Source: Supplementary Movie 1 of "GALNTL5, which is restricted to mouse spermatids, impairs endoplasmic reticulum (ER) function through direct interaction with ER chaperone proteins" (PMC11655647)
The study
The authors made lines of GC-2spd(ts), a mouse spermatocyte-derived cell line that does not normally express Galntl5, carrying a vector in which GFP-tagged GALNTL5 is switched on by adding the chemical cumate. They use these lines to ask what GALNTL5 does in cultured cells.

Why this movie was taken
It is the no-inducer condition, GALNTL5-GFP/GC-2spd cells cultured without cumate, for comparison with a film of the same line with cumate. Single panel, phase contrast only; no fluorescence channel is shown, so GFP cannot be seen. Cells were seeded in 12-well plates and kept at 37 °C, 5% CO2 in a stage-top chamber. About 254 distinct frames, 17 min apart, over about 72 h; the clock printed at lower right (hours and minutes) runs from 0h00m to 71h41m. The file repeats frames (1524 in all). No scale bar is visible in the first and last frames.

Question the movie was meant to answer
How do the number, shape and survival of these cells change, if at all, over three days without the inducer?

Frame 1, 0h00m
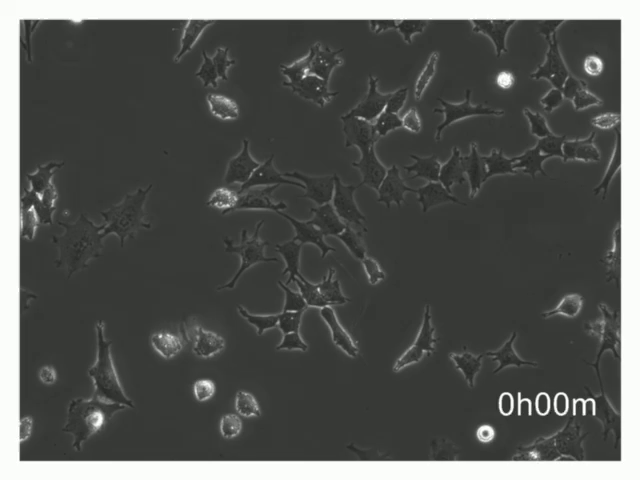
These are GC-2spd(ts) cells, a line made from mouse spermatocytes that now grows as an adherent culture rather than progressing through spermatogenesis. From other work, the line was immortalised with SV40 large T antigen and a temperature-sensitive p53, and at 37 °C it normally proliferates. Each cell grips the plastic through adhesions, spreads by actin-driven protrusion, and rounds up to divide. In typical cumate switches, a repressor sits on the promoter until cumate releases it, so without cumate the cells should make little GALNTL5-GFP. Leak cannot be checked here, since phase contrast does not show GFP. The film therefore sets the baseline for growth, shape and survival against which the induced cells are judged.

At the start the culture is sparse, with ample open substrate for growth. Most cells are attached and well spread, thin enough to look phase-dark, with short spikes and tapering processes. Many touch in chains and small islands, while others are solitary, some of them spindle-shaped. A minority are compact and phase-bright because they are thicker: some granular and partly spread, a few fully round. These could be dividing, weakly attached or dying, and a single frame cannot decide; what each does next will tell.

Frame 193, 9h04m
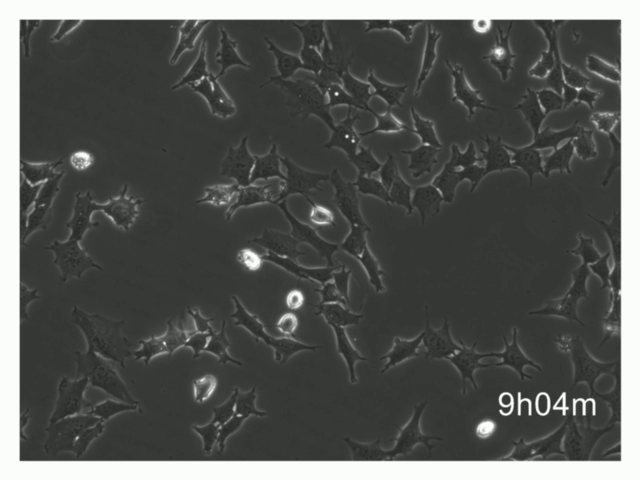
Without cumate the cells are proliferating and filling open plastic, and most of the compact cells seen at the start have proved viable. Bare substrate falls from about 68% to 59% of the field. Below the central islands, four granular cells round up in turn between 1h08m and 3h41m, then flatten into small clusters of spiky, joined cells. Two lower-left cells become touching pairs at 1h08m, and a central cell at 3h24m, and all have spread within about an hour. That is mitosis, in which cortical tension and loosened adhesions round the cell before the daughters re-spread. Two neighbours near the central group are flat at 8h47m and both round at 9h04m, so they are probably entering mitosis in step.

Not every bright cell is dividing. One near the upper edge stayed round for over four hours before elongating, more like late attachment. Another lower down has stayed round throughout, too long for ordinary mitosis, so it is probably arrested, unattached or dying. A small granular body near the upper edge never spreads and lies on a neighbouring cell by 7h22m, so it is probably a dead cell. Spread cells keep their spiky shape, with no sign of widespread death.

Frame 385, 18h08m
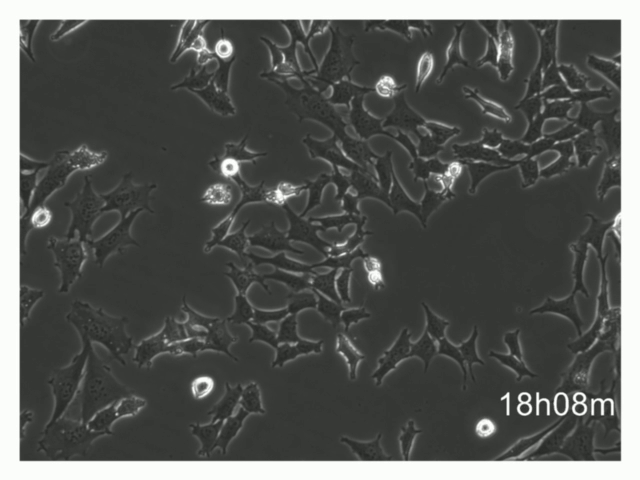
Without cumate the cells keep cycling, and division is now easy to follow. The two neighbours that were round at 9h04m prove to be separate mitoses: one is a touching pair at 9h38m, the other is lumpy by 9h55m, and all have flattened by 10h29m. On the left, a spiky cell rounds by 9h38m, is a round pair at 10h29m, probably late cytokinesis, and its two presumed daughters are spread by 11h20m. In the lower chain, two well-separated cells are round at 11h54m and two more follow, each round for about an hour and a half or less; about four cells become six or seven.

Between 17h17m and 17h51m a burst follows, with about ten cells round at once in the central group and upper strands. Neighbours dividing in close succession may be related.

The central group is now packed with narrower cells, though the large gap beside it stays open. The long-round cell on the left also spread, so prolonged rounding need not mean death. Two compact cells near the bottom remain unspread, alive or not. The knobbly bright pair at the central group's edge could be finishing division or blebbing.

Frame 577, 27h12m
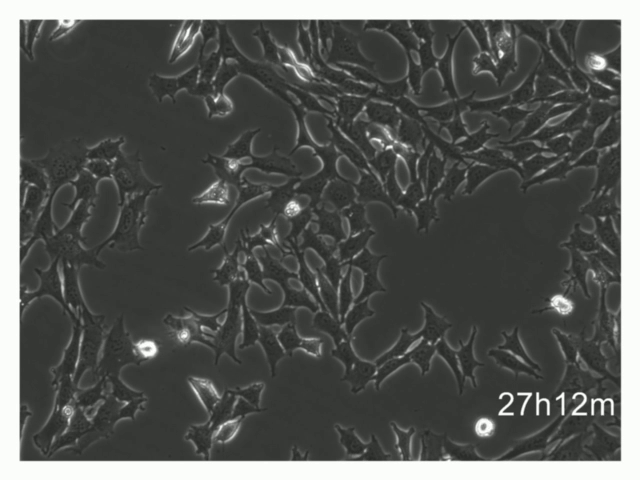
Without inducer the culture is still growing mainly by division, including among its largest, flattest cells. In the lower-left island, one broad cell pulls in to a large round body at 22h40m, is a touching pair at 23h14m and by 23h48m has left smaller, joined spiky cells. This is mitosis, with the daughters rebuilding adhesions within about half an hour of cleavage. More large cells round up nearby at 24h05m and 24h39m, and spread cells fill those sites by 27h12m, so breadth here does not mean permanent cell-cycle exit.

The knobbly pair left flat cells by 19h33m, favouring division over death. One of the two long-round cells near the bottom has finally spread, while the other remains round. In the granular cluster of the lower chain, a cell thickens at 21h15m, blebs at 21h32m, condenses to a compact sphere by 21h49m and collapses to small remnants at 23h31m. That sequence fits apoptosis, though no death marker is shown.

Cells above the large gap now pack into narrow, aligned strands, and the central group has joined the lower chain. The gap itself barely shrinks, so most growth is local infilling, perhaps because neighbours hold together.

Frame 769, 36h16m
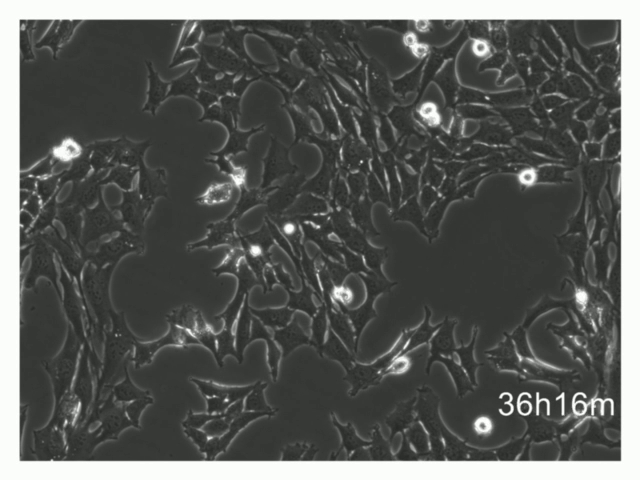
Without inducer the culture is still dividing briskly, and the central group supplies a burst of mitoses. At least five cells are round there at 34h34m; none of them was round at 33h09m, and by 36h16m most have been replaced by spread cells. Near-synchronous rounding again suggests related neighbours with similar cycle lengths. Round pairs in the upper strands are probably finishing division now.

The central group adds further convincing signs of death. The bright granular cell there contracts into a small, compact sphere, and a neighbour, knobbly at 30h02m, does the same by 30h36m to 31h44m. Both stay shrunken for hours without re-spreading, unlike mitotic cells, which fits apoptosis, though no death marker is shown. They are few against the many divisions.

Below, a round cell flattens by 30h02m and its processes bridge the left island to the lower chain. The long-round cell near the bottom remains unspread. Infilling continues to outpace closure of the large gap.

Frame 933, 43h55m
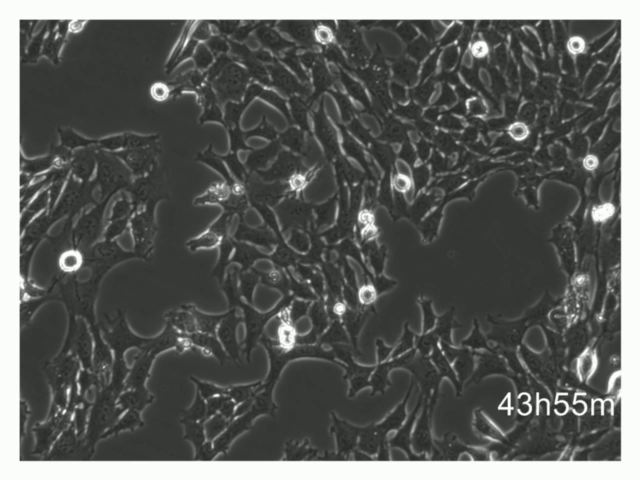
Without inducer, division stays frequent and is now closing the spaces between islands. At 39h57m at least seven cells are round in the upper strands; by 43h55m narrower, more tightly packed cells fill that area. Below the large gap, neighbouring round cells at 38h49m to 39h57m are replaced by spread cells, which link the central group to the lower-right cells. The small square island has also joined the network. In the central group another cluster rounds up after 42h47m, one cell with spiky threads that are probably retraction fibres, left when mitotic cells pull in.

The granular cell at the group's left edge rounds by 39h57m and re-spreads by 42h47m, so granularity did not foretell death. The long-round cell near the bottom finally flattens and elongates from 38h49m, so it was viable, not dying.

The two shrunken spheres never re-spread. One fades to a faint ring, as expected if its membrane failed, strengthening the case for death. Losses remain few.

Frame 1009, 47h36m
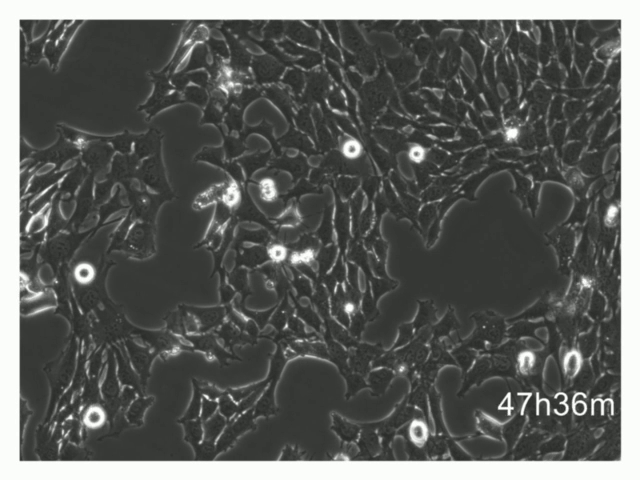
Without inducer the upper strands produce another burst of mitoses. About ten cells are round there at 44h29m and only a few by 46h28m, leaving narrower, more crowded cells. This comes so soon after the 39h57m burst that these are probably different cells, not the same ones dividing twice.

Cleavage is now better resolved. At the central group's left edge, one cell contracts at 44h29m, is round from 44h46m, forms a touching pair by 46h11m and has spread by 47h02m. A cell bordering the large gap follows similar timing, as expected for mitosis and cytokinesis. The gap meanwhile loses about a tenth of its area. Another round central cell is doubled by 47h36m.

Death continues at a low level. A central cell that was flat at 45h20m turns knobbly at 45h37m without a smooth round stage and remains a lumpy clump through 47h36m, which fits apoptotic blebbing, although delayed cytokinesis is possible. A similar clump in the upper strands, which was round and then paired, shrinks by 47h36m and may also be dying. Divisions still clearly outnumber losses.

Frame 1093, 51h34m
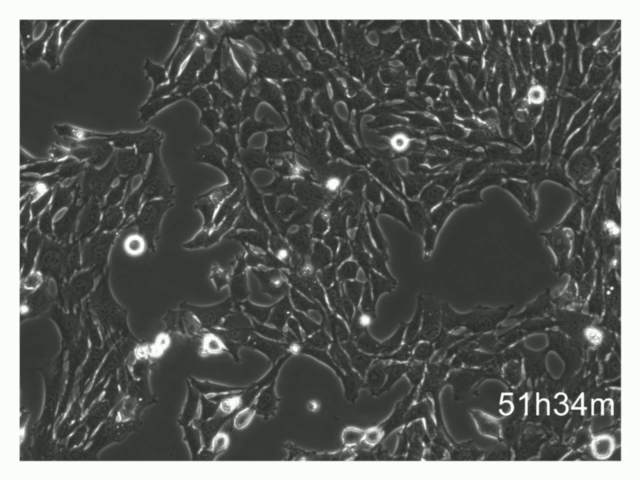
Without inducer, division stays frequent even as the centre crowds. The doubled central cell has spread by 48h10m. A nearby cell is round from about 48h10m, becomes a lumpy pair at 49h35m and is flat by 50h09m; one in the upper strands goes from sphere to paired body to spread cells between 50h09m and 51h34m. Mitotic timing therefore looks little changed. Another central cell stays round for about two hours, from 49h01m to 51h00m, then gives way to spiky, spread cells. Rounding now shifts to the lower-left cells and the square island, where several cells are round or paired.

Cell death is clearer too. The lumpy clump never re-spreads, but separates into two small bright bodies by 49h18m that stay compact at 50h09m, favouring apoptosis (perhaps of two sisters) over delayed cytokinesis. Another central cell, granular at 50h09m, is a compact sphere from 50h26m and still so at 51h34m, probably dying. Crowding might contribute, but these losses remain a minority.

Cells along the large gap's margin advance, taking about a seventh of its area, while infilling continues elsewhere.

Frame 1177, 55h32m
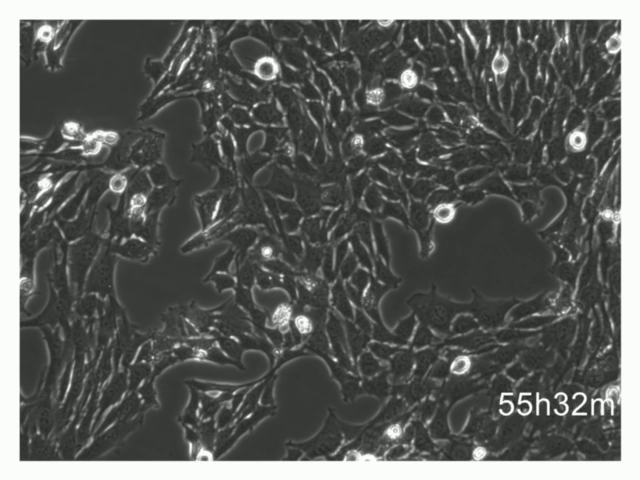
Without inducer, mitoses continue across the culture, with a run of them now along the left island's free margin. One edge cell, round through 52h08m, is replaced by two elongated, flattening bodies at 52h42m. The cell above contracts at 52h08m, is round at 52h42m, paired at 53h33m and re-spread at 54h07m. That fits cleavage followed by renewed adhesion, as timely as in earlier divisions. More edge cells round afterwards, and rounded or paired cells in the square island give way to spread ones by 55h32m.

Below the left gap, the bright chain seen at 51h34m spreads into cells that strengthen the bridge to the central group. Cells below the large gap push spiky protrusions into it and advance modestly, but it remains open.

The central sphere that appeared at 51h34m drifts without re-spreading and is dimmer at 55h32m, supporting death. Two new knobbly bodies in the lower central group could be finishing division or blebbing. Loss still looks minor.

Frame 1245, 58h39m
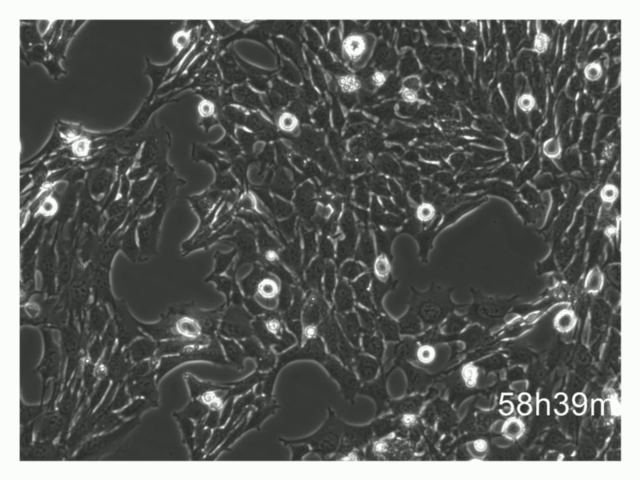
Without inducer, the culture keeps dividing even where cells are packed into a near-continuous sheet. Left of the large gap, one cell is round at 56h06m to 56h40m, paired at 56h57m and spread by 57h31m. Another, at the central group's left side, is round by 56h40m, becomes a touching pair by 57h31m and has flattened by 58h05m. Mitotic exit and re-adhesion therefore still take about an hour. More than a dozen cells are round at 58h39m, so crowding has not obviously halted the cycle. One large upper cell stays round for about two hours, perhaps a slower mitosis.

The two knobbly bodies in the lower central group shrink to compact spheres by 56h06m and never re-spread, favouring apoptosis over division. A lumpy upper cell also fails to flatten, and a flat neighbour blebs at 58h05m and is a granular mass by 58h22m without rounding first, so both may be dying. Deaths look more frequent but remain outnumbered.

Left-island and upper-strand cells have now joined across the channel between them. Margin cells have also advanced into the large gap, which loses about a fifth of its area.

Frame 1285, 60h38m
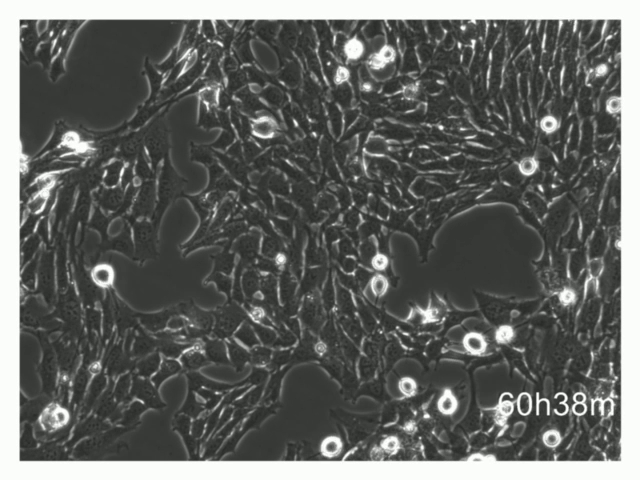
Without inducer, division remains frequent, and a cluster of mitoses below the large gap shows how rounding briefly gives back substrate. A broad margin cell starts withdrawing at 59h30m, is round by 60h04m and is a bright, spiky body at 60h38m, probably daughters re-spreading. Elongated cells just below round up together, leaving bare patches among them; at least one is still round. A cell on the gap's right side stays round from 58h56m to 60h04m, is paired at 60h21m and elongates by 60h38m. One below the left gap follows a similar course and has flattened. Mitotic exit and re-adhesion therefore remain prompt despite crowding.

The large upper cell that I suggested might be a slower mitosis instead turns knobbly by about 59h13m and condenses into a smaller, solid bright sphere by 60h04m without visible daughters. That favours death, possibly after mitotic arrest. Granular neighbours also shrink without flattening, so losses appear locally clustered, but divisions still outnumber them.

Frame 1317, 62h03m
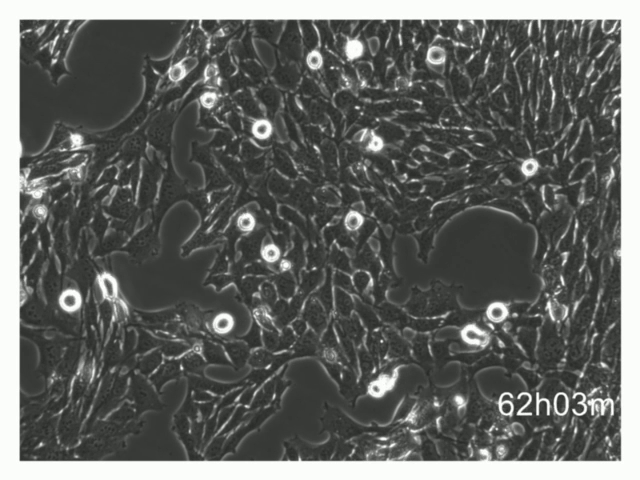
Without inducer, mitotic cells keep completing division and reclaiming substrate. The spiky body below the large gap flattens by 61h12m into cells that edge back into the gap, supporting the earlier reading of re-spreading daughters. Just beyond it, another margin cell pulls in at 61h12m and is round by 61h46m, vacating ground again. Despite this exchange the margin makes net progress, and the gap loses about a tenth of its area.

Two round cells further below both become pairs by 61h12m, but their daughters differ: one pair has largely spread by 61h46m, while the other is still bright and lumpy at 62h03m, perhaps slow to re-attach or in trouble. Mitotic exit is not uniform. One upper-right cell also stays round throughout, and two central neighbours round together by 61h29m.

The solid upper sphere never re-spreads, supporting death. One granular neighbour condenses to a compact sphere by 61h46m and collapses to small remnants at 62h03m, another dwindles to a bright speck and a third fades to a faint disc. None visibly re-spreads, so losses here do look locally clustered.

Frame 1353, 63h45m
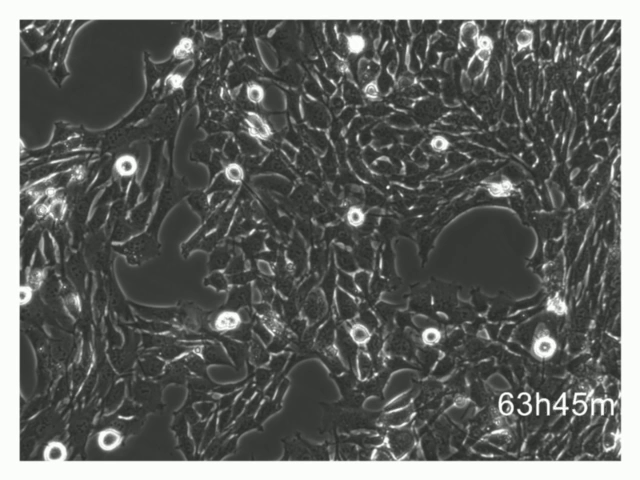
Without inducer, the cells are still completing mitosis in near-confluent areas, and several slow or doubtful ones resolve as successful divisions. The bright, lumpy pair below the large gap elongates by 62h37m and flattens by 62h54m, so it was slow to re-attach, not dying. The upper-right cell that had stayed round becomes lumpy at 62h20m to 62h37m and is no longer distinct by 62h54m, probably a delayed division.

The two central neighbours stay in step: both become lumpy pairs at 62h54m and are spread by 63h28m, consistent with related cells sharing cycle timing. The round cell on the large gap's lower margin divides at about 62h54m, and its presumed daughters re-cover most of the ground it gave up, leaving the gap almost unchanged.

More cells round up, including a large one right of the gap. The solid upper sphere alone persists unspread, still fitting death; no new death is convincing.

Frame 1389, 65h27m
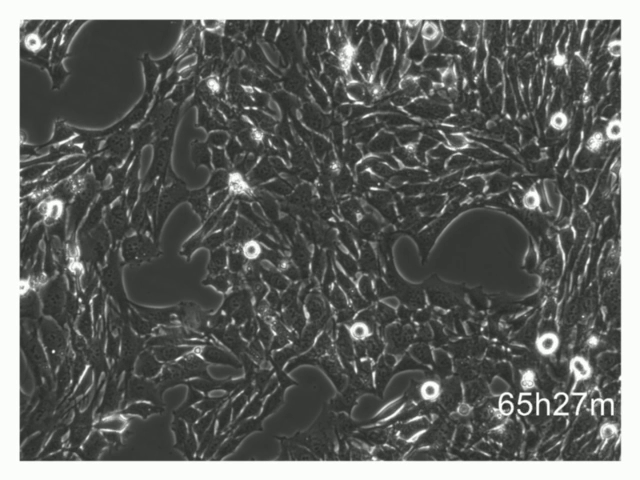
Without inducer, the near-confluent culture keeps dividing, and most mitotic exits remain fast. The round cell below the large gap becomes a pair at 64h02m and has flattened by 64h36m. A cell left of the central group is paired at 64h19m and nearly spread by 64h53m, and one near the lower-left margin follows by 65h10m, as expected for prompt cytokinesis and rebuilding of adhesions.

Other cells hold longer. The large cell right of the gap and one below the gap's left end stay round for all of the 1h42m, so they may be delayed before anaphase, though earlier slow cells did divide. A flat cell between the central group and the left gap rounds by 64h19m and is still round at 65h27m. Margin cells meanwhile take about an eighth of the large gap's area.

A lower-right cell turns knobbly by 64h53m without a smooth round stage being caught, then becomes a smaller lobed body, favouring blebbing and death. The solid upper sphere gives way to an irregular, granular body by 65h27m. Break-up of a dead cell is likeliest, but late re-spreading is not excluded.

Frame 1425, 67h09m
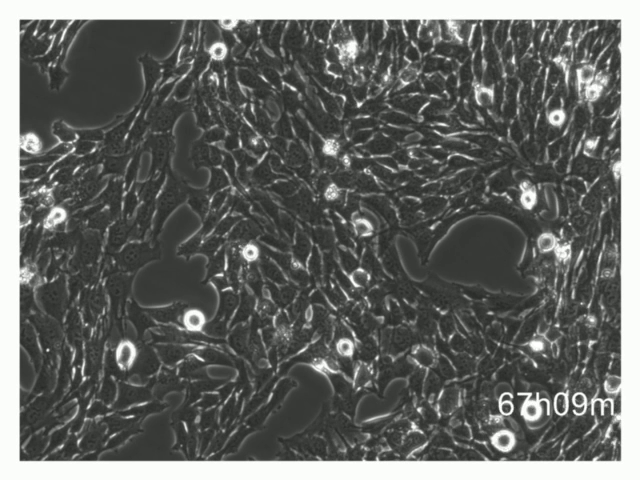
Without inducer, the near-confluent culture keeps dividing, and a long-delayed mitosis completes. The large cell below the gap's right end stays round through 66h01m, becomes a lobed pair at 66h18m to 66h35m and has flattened by 67h09m. Its mitosis was therefore slow, perhaps held at the spindle checkpoint, but not fatal. Two round cells below the gap's left end are paired or lumpy at 65h44m and then flatten quickly.

The knobbly lower-right cell contracts to a compact body and never re-spreads, strengthening the case for death. The granular upper body also stays unspread, making late recovery less likely. New lumpy bodies in the centre remain granular at 67h09m and may be blebbing.

Margin cells narrow the large gap's left lobe and advance modestly along its edges, while a cell rounding at the left gap's lower edge by 66h35m gives substrate back. One cell left of the central group stays round throughout, its fate undecided.

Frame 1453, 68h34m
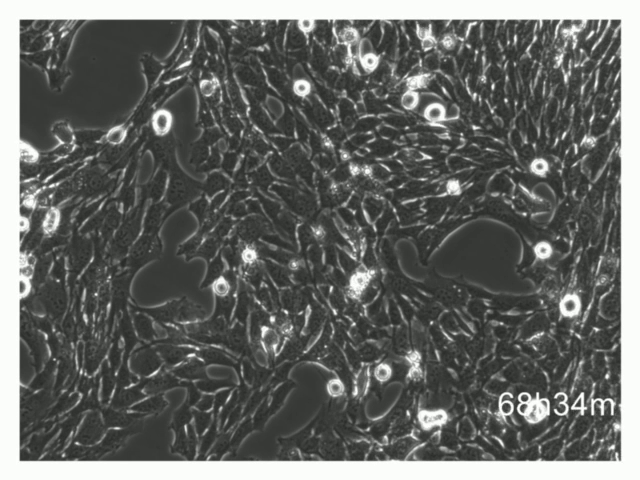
Without inducer, the near-confluent cells are still completing mitoses quickly. The round cell on the left gap's lower edge becomes a lumpy pair at 67h43m and is flattening by 68h00m, and its presumed daughters re-cover ground it had vacated. A cell in the upper-right strands is round at 67h26m, paired at 67h43m and flat by 68h00m. Near the bottom right, one cell is paired at 68h00m, and another, round for most of an hour, becomes lobed at 68h34m.

New mitotic cells withdraw as others spread: two neighbours in the upper strands round up by 68h34m, exposing substrate beside them. Even with this turnover, spreading wins at the large gap, which loses about a fifth of its area.

The central granular bodies dwindle to small bright remnants, favouring death. A cell above the large gap rounds by 68h00m, then is knobbly and smaller at 68h34m, so blebbing or unfinished division both remain possible. The cell left of the central group stays round until 68h17m, about four hours after it rounded, and is smaller with a knobbly edge at 68h34m. It shows no daughters, so death after mitotic arrest is becoming likelier.

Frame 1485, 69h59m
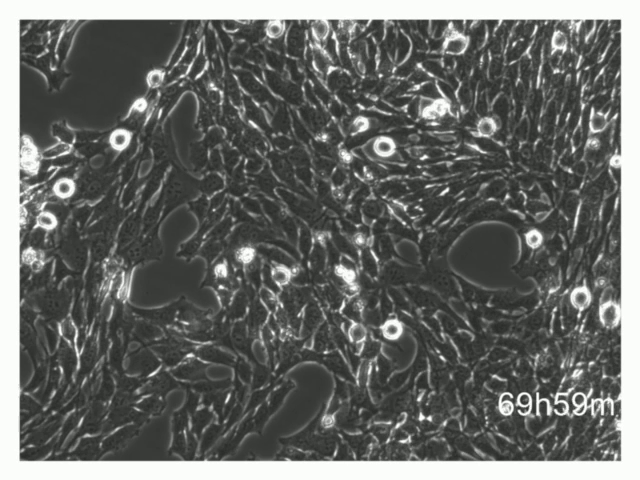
Without inducer, near-confluent cells still finish mitosis promptly. Beside the upper-left opening, a round cell becomes a lumpy pair at 68h51m and is flat by 69h08m. Two neighbours on the left gap's edge contract together at 69h08m, then divide or elongate by 69h42m and are re-spreading by 69h59m, as related cells in step would. The two round upper-strand neighbours exit separately: one turns lumpy at 69h25m, the other by 69h59m. A round cell on the left gap's right side becomes a clear pair at 69h08m and starts to elongate by 69h42m. The round cell right of the large gap has not divided in nearly three hours, since at least 67h09m, so it may be held before anaphase.

One doubtful cell now looks viable: the knobbly one above the large gap is flat by 68h51m, favouring division. The cell left of the centre, held round for about four hours, instead turns granular at 68h51m and stays a compact, unspread body. Death after a prolonged mitosis is likely. Granular clumps also collect at the far left, undecided.

Margin cells now visibly narrow the large gap from its left side, probably by lamellipodial spreading, taking about a quarter of its area.

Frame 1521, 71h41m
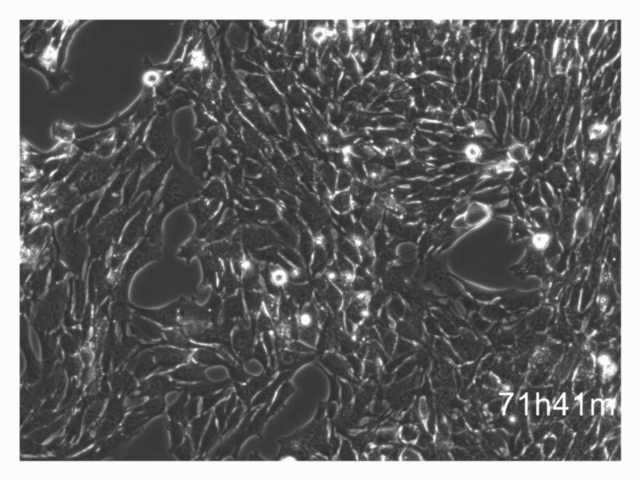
Without inducer, the cells are still dividing at the film's end, having grown from sparse islands to a near-confluent sheet of narrower cells with few losses. The round cell below the large gap is paired at 70h33m and flattening by 70h50m. The one beside the upper-left opening is lumpy at 71h24m and re-spread by 71h41m. Fewer cells are round now, but earlier bursts also had lulls, so this need not mean contact inhibition.

The long-held cell right of the gap turns knobbly at 71h24m and is a smaller, solid bright body at 71h41m, without clear daughters. Death after mitotic arrest is likely, though the film ends too soon to exclude late division. The granular cell right of the left gap dwindles to a bright remnant, supporting death, and a central granular cell also condenses. The far-left clumps mostly give way to flatter cells, weakening my suggestion that they were dying.

A broad margin cell spreads into the large gap from its right, while another contracts above.

